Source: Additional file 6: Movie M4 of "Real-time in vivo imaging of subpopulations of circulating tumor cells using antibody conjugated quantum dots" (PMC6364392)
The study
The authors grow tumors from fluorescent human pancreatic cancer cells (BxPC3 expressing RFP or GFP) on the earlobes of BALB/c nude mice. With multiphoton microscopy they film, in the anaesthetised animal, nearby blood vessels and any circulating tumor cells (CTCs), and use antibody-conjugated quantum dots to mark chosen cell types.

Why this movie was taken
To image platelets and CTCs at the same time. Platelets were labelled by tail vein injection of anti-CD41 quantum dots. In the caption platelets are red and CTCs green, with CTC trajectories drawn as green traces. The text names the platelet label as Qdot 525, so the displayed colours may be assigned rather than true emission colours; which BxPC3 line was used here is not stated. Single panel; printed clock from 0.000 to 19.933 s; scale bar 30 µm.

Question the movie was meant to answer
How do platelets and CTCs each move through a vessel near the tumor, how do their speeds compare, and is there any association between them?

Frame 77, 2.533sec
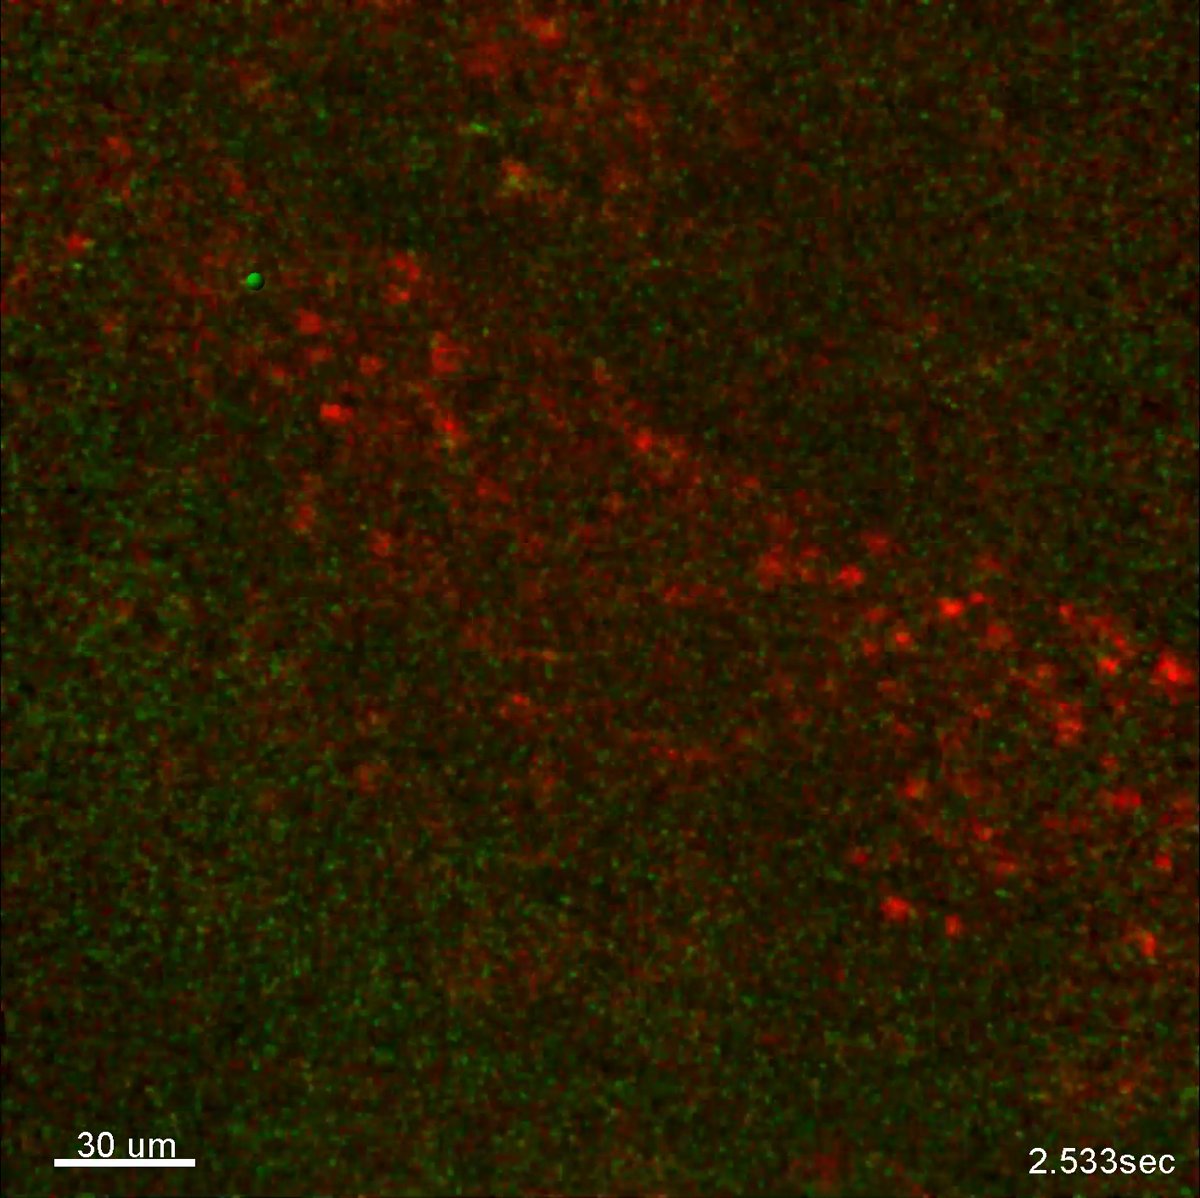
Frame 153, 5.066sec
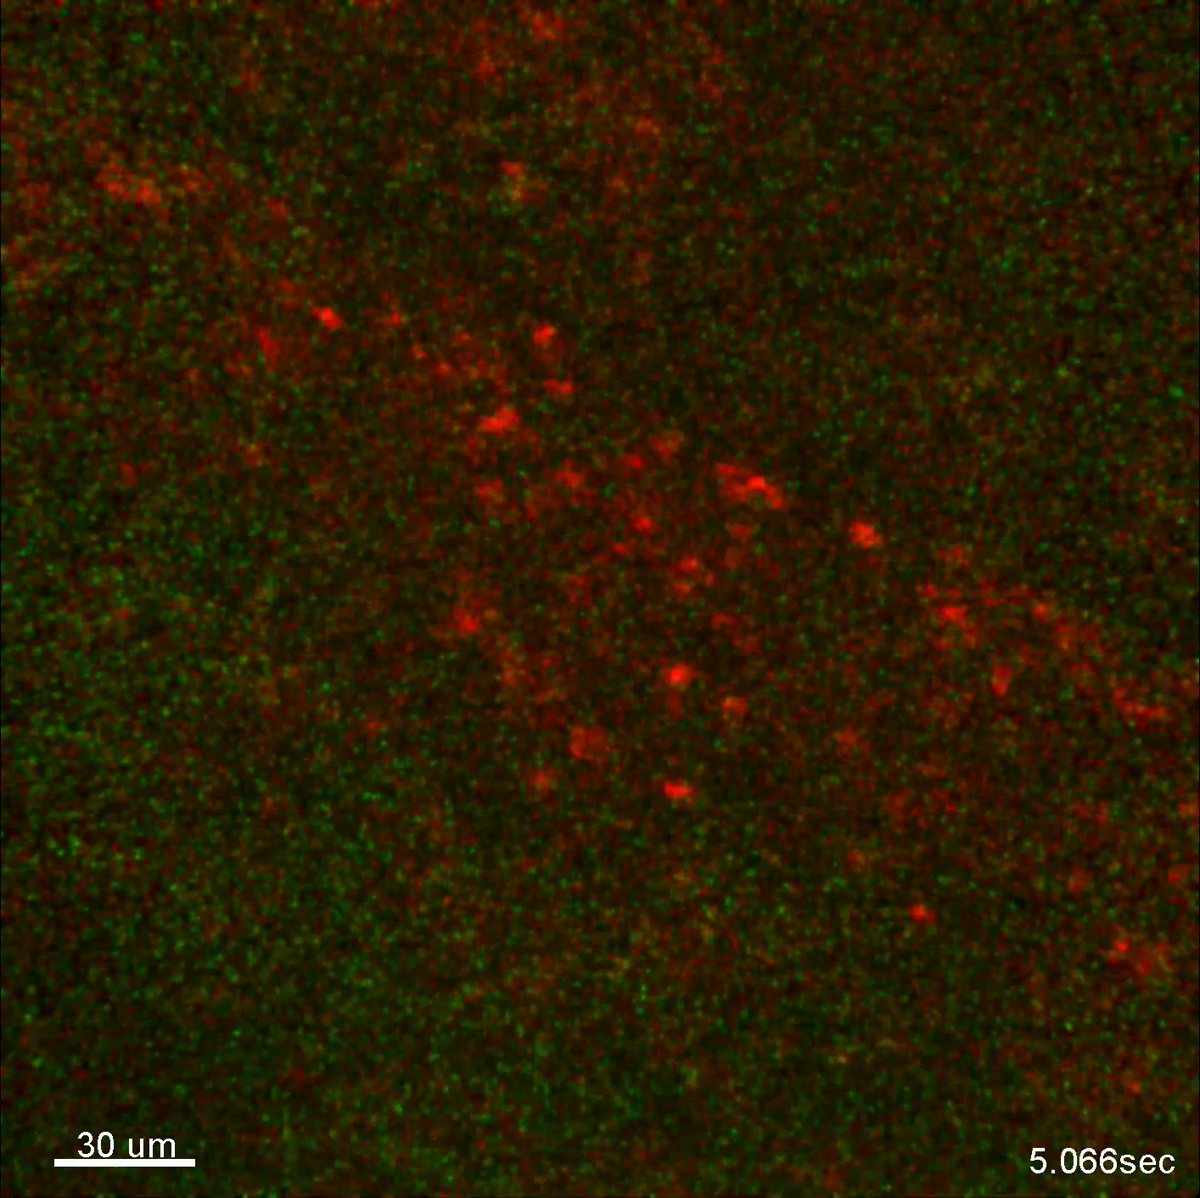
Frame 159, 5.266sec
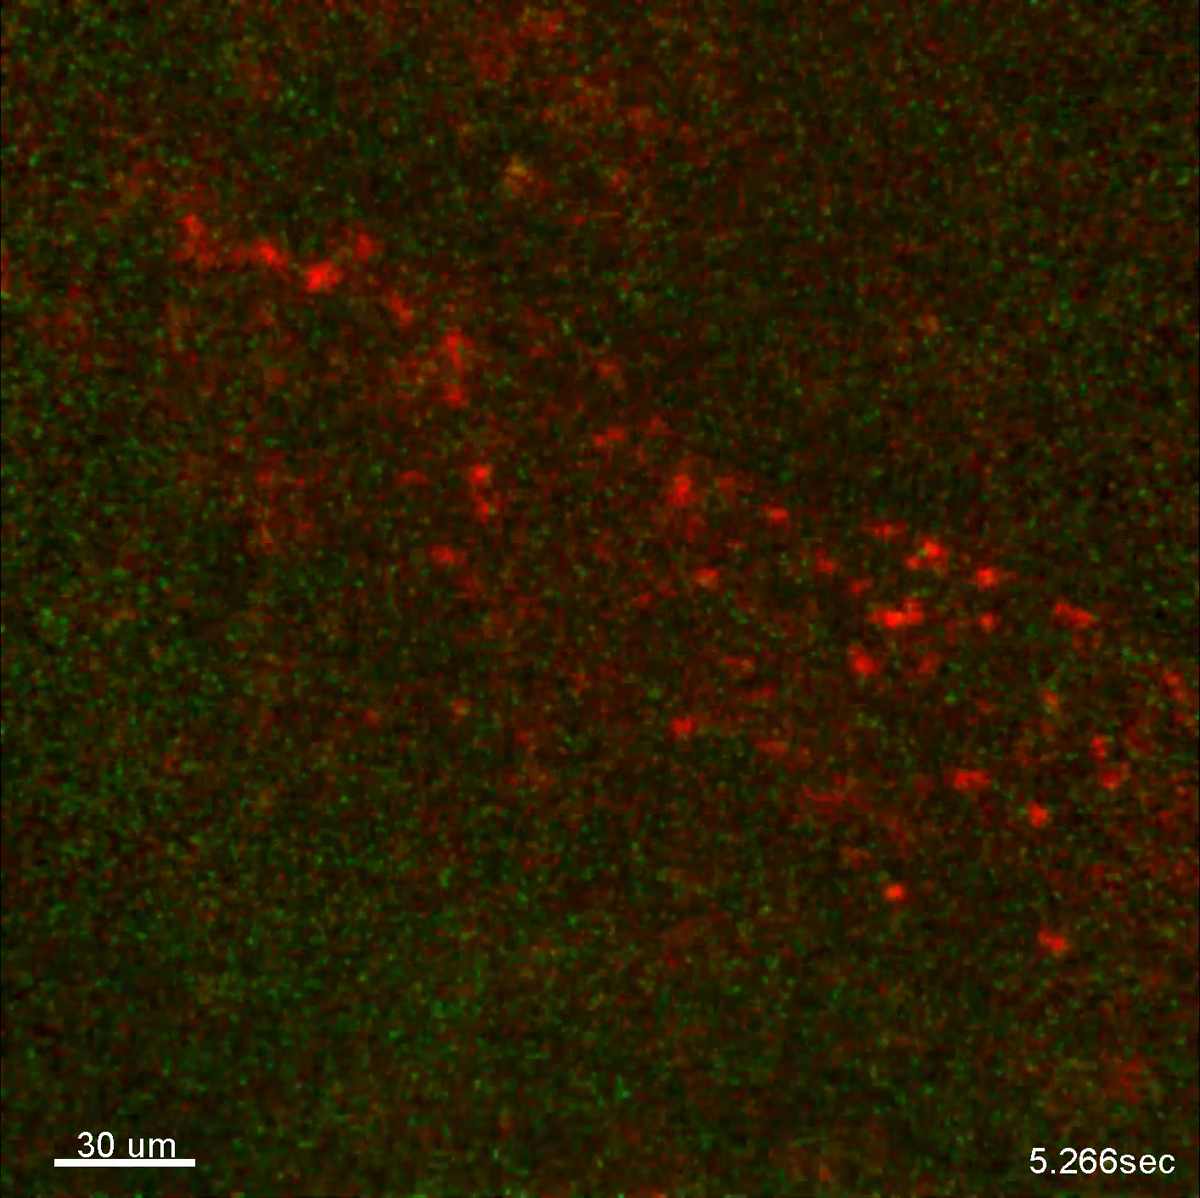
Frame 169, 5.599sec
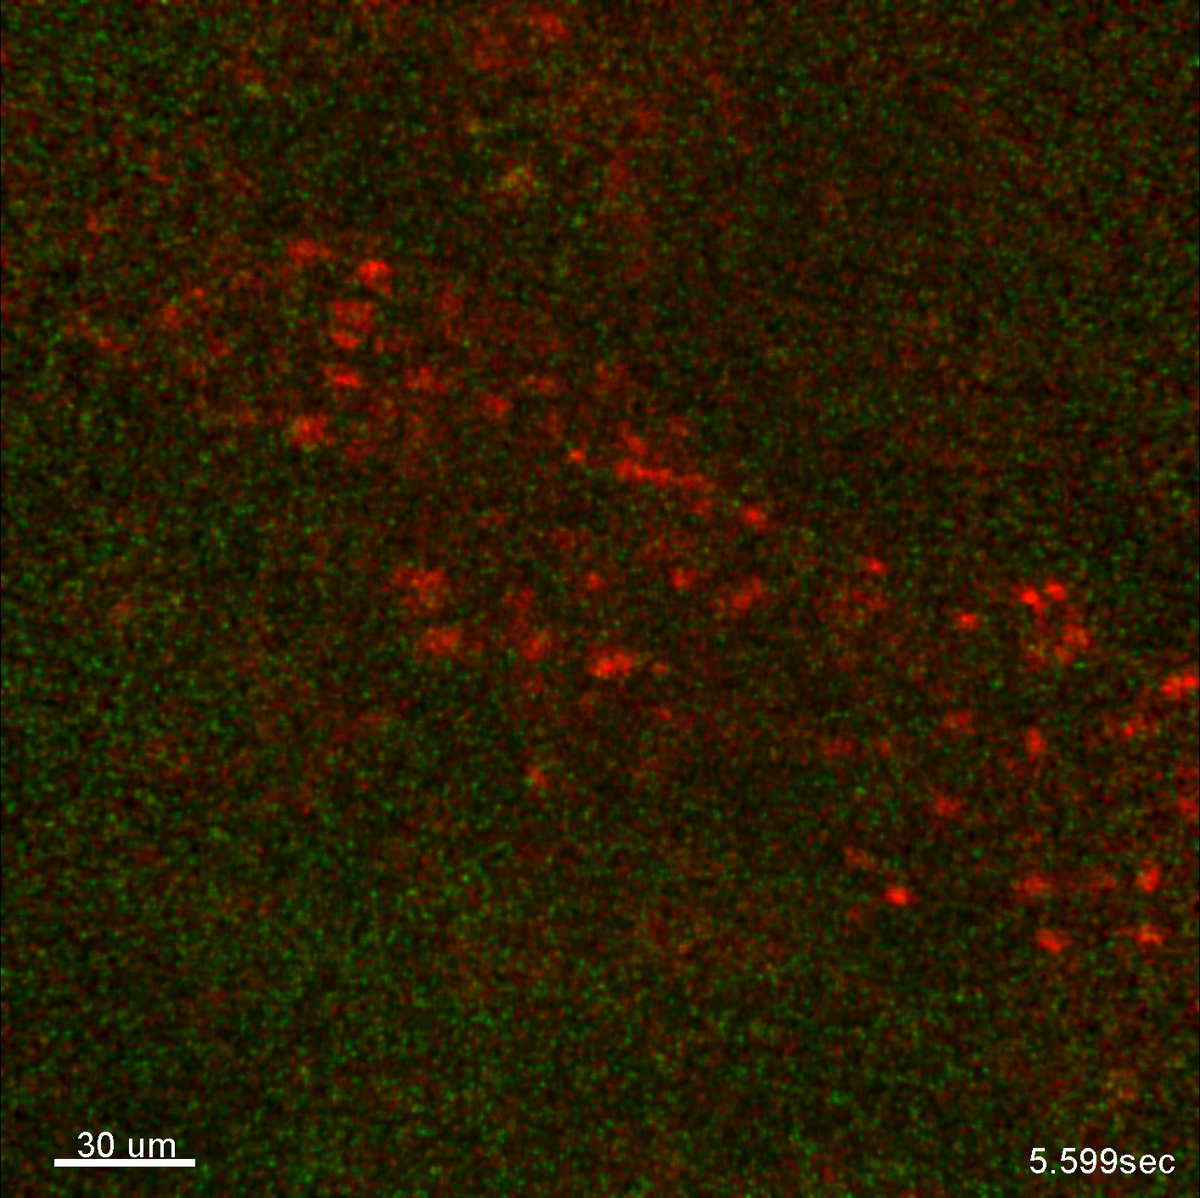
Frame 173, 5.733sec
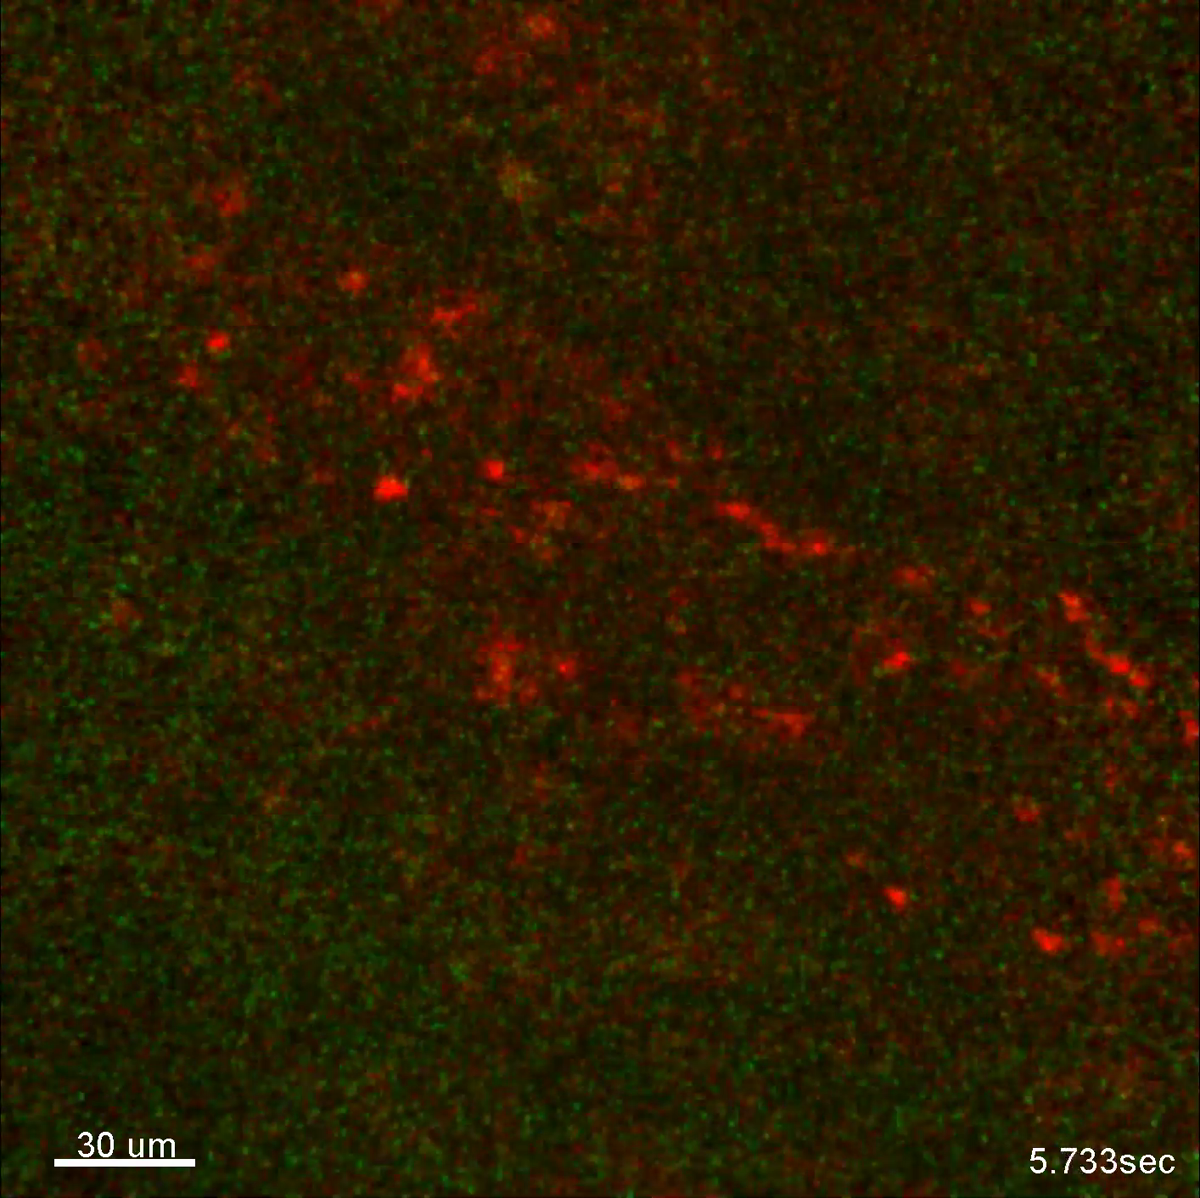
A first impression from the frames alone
The marked CTCs imply an extraordinary tumor-cell concentration. Seen: twelve marked runs, probably about eight cells, pass in roughly 11 s, without a cell-sized tumor-channel signal around the marks. Inference: treating the stream as a 65 µm tube at a mean 200 µm/s gives about 0.66 nL/s, or about 7 nL in that time, hence about one CTC per nL, near 1,000 per µL. Since an optical section samples only part of the lumen, the true figure would be higher. That is a substantial fraction of typical leukocyte counts, so either this vessel directly drains heavily shedding tumor, or some marks follow noise, debris or fragments.

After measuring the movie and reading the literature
Tumor-cell marks imply implausibly dense cells in blood
If every green mark drawn on this film were a tumor cell, blood in this small vessel would hold roughly 600 to 1,100 tumor cells per microlitre, yet none of the twelve marked runs shows a bright, cell-sized signal, so the count is doubtful although the film cannot show what the marks really follow.

The decisive tests, raw frames without spheres and a tumor-free mouse, cannot be run, so what the marks follow is untested. What can be tested is whether the count is there, whether the arithmetic holds, and whether the pixels show cells.

The marks are there: twelve runs, 69 positions, all between frames 4 and 328. Linking neighbouring runs gives about eight objects. In the reader's 65 um tube at 200 um/s, eight in 11 s is 1,096 per uL; over the 20 s film it is about 600, unless tracking was stopped early. Flow measured from the platelet channel, about 135 um/s averaged across the stream, gives nearly the same volume. The calculation holds within about two-fold.

The cells are not visible. In 0 of 12 runs is there a bright cell-sized signal; green rises only a few grey levels within about 6 um, where a filled cell at the authors' five-fold criterion should spread well beyond the 1.6-3.6 um spheres. Several results go the other way. Green is slightly raised in 11 of 12 runs. In unmarked frames beside or between runs, 7 of 21 distinct frames have a green peak on the predicted path above the 95th control percentile, as faint spots a few um wide. The static scale bar shows no halo. And in M3 the authors' own 7-8 um CTC shows strong green in only 5 of 12 frames, so a tumor cell need not fill with green.

The concentration is extreme, the flux is not. Pancreatic tumors in nude mice gave at most 7,791 cells per mL systemically, and Lewis lung carcinoma 52 per uL in right-heart blood. Yet 1,440 per hour fits whole-mouse pancreatic shedding of 65-6,000 per hour, although one ear vessel would carry it all. Comparing local tumor blood with systemic leukocyte counts overstates the paradox.

The paper reports similar or higher counting rates: 100 per minute at 0.2 mm/s in a 50 um vessel implies about 4,200 per uL. It makes no conversion and describes no tumor-free count. Fig S6 appears to plot steps of these very runs, so its CTC sample is probably about eight objects.

I favour over-counting of faint small signals (about 60%), with real undiluted cells or fragments open. This is a caution about counting in this one movie, not a biological discovery.

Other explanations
1. Real undiluted tumor outflow, about 15%. For: 8 per 20 s is 1,440/h, within the 65-6,000 CTC/h of 12 of 14 PDAC mice, two others exceeding 50,000/h; the vessel is near the tumor and the paper says distant sites would be diluted by orders of magnitude; M3 CTCs have weak, patchy green. Against: one small ear vessel would carry a whole animal's typical load.
2. Real tumor fragments, or cells grazed by the optical section, about 15%. For: faint few-um spots in 7 of 21 unmarked frames; Fig 2 CTCs are also tiny dots. Against: nothing separates them from debris; grazed whole cells would make the concentration higher still.
3. Platelet bleed-through into green: part of the best explanation. For: frame 23 spot is also red. Against: stacked red at the marks is not raised (52 vs 53).
4. Volume error: profile and width change the estimate about two-fold, not 100-fold; optical sectioning raises it.
5. Chance burst: one object in 20 s would still imply about 74 per uL, so a 13 nL sample cannot measure a systemic rate.
About 10% is left for mixtures I cannot separate.

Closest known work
Nearest: PMC8479082 (opened passages), blood exchange in tumor-bearing mice, intravasation 60-107,000 CTC/h, PDAC mostly 65-6,000/h. Same: shedding rate, which the M4 flux fits. Differs: whole animal, dedicated CTC counter, no single draining vessel.
PMC6706145 (opened passages): human PDAC-GFP orthotopic in nude mice, 21-7,791 CTC/mL. Same: GFP pancreatic tumor, nude mice. Differs: systemic blood, flow cytometry.
PMC2011528 (opened passages): Lewis lung carcinoma up to 51,567 cells/mL in right-ventricular blood. Differs: central blood, 10-20 times below this estimate.
PMC6399281, PMC7677561 (openings only): diffuse in vivo flow cytometry treats mouse CTCs as rare.
Left as new: only the plausibility check of this paper's counts. Seven searches showed no published criticism of them.

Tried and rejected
First full-resolution blob search gave no output; redone at half resolution. Its strongest peaks outside the marks, read from the list and not linked by a tracker, formed no evident runs; a static faint spot near (510,180) was found 482 times, so weak static spots are detectable, but sensitivity to a moving cell was only calculated for ideal discs, not tested by injection. The halo in 11 of 12 runs was not taken as proof of cells: trackers choose local maxima and encoding may spread the overlay. The static scale bar gave no halo, which speaks against a simple encoding cause but is not an equal control for moving marks. The extrapolated frames also favour noise selected by the tracker only weakly, since unmarked frames were not what it selected. Green brightness is stable (26.7-28.5), so bleaching does not explain the end of marks; eight uniform random events would all precede frame 329 with probability 0.008, so tracking was perhaps stopped or events clustered.

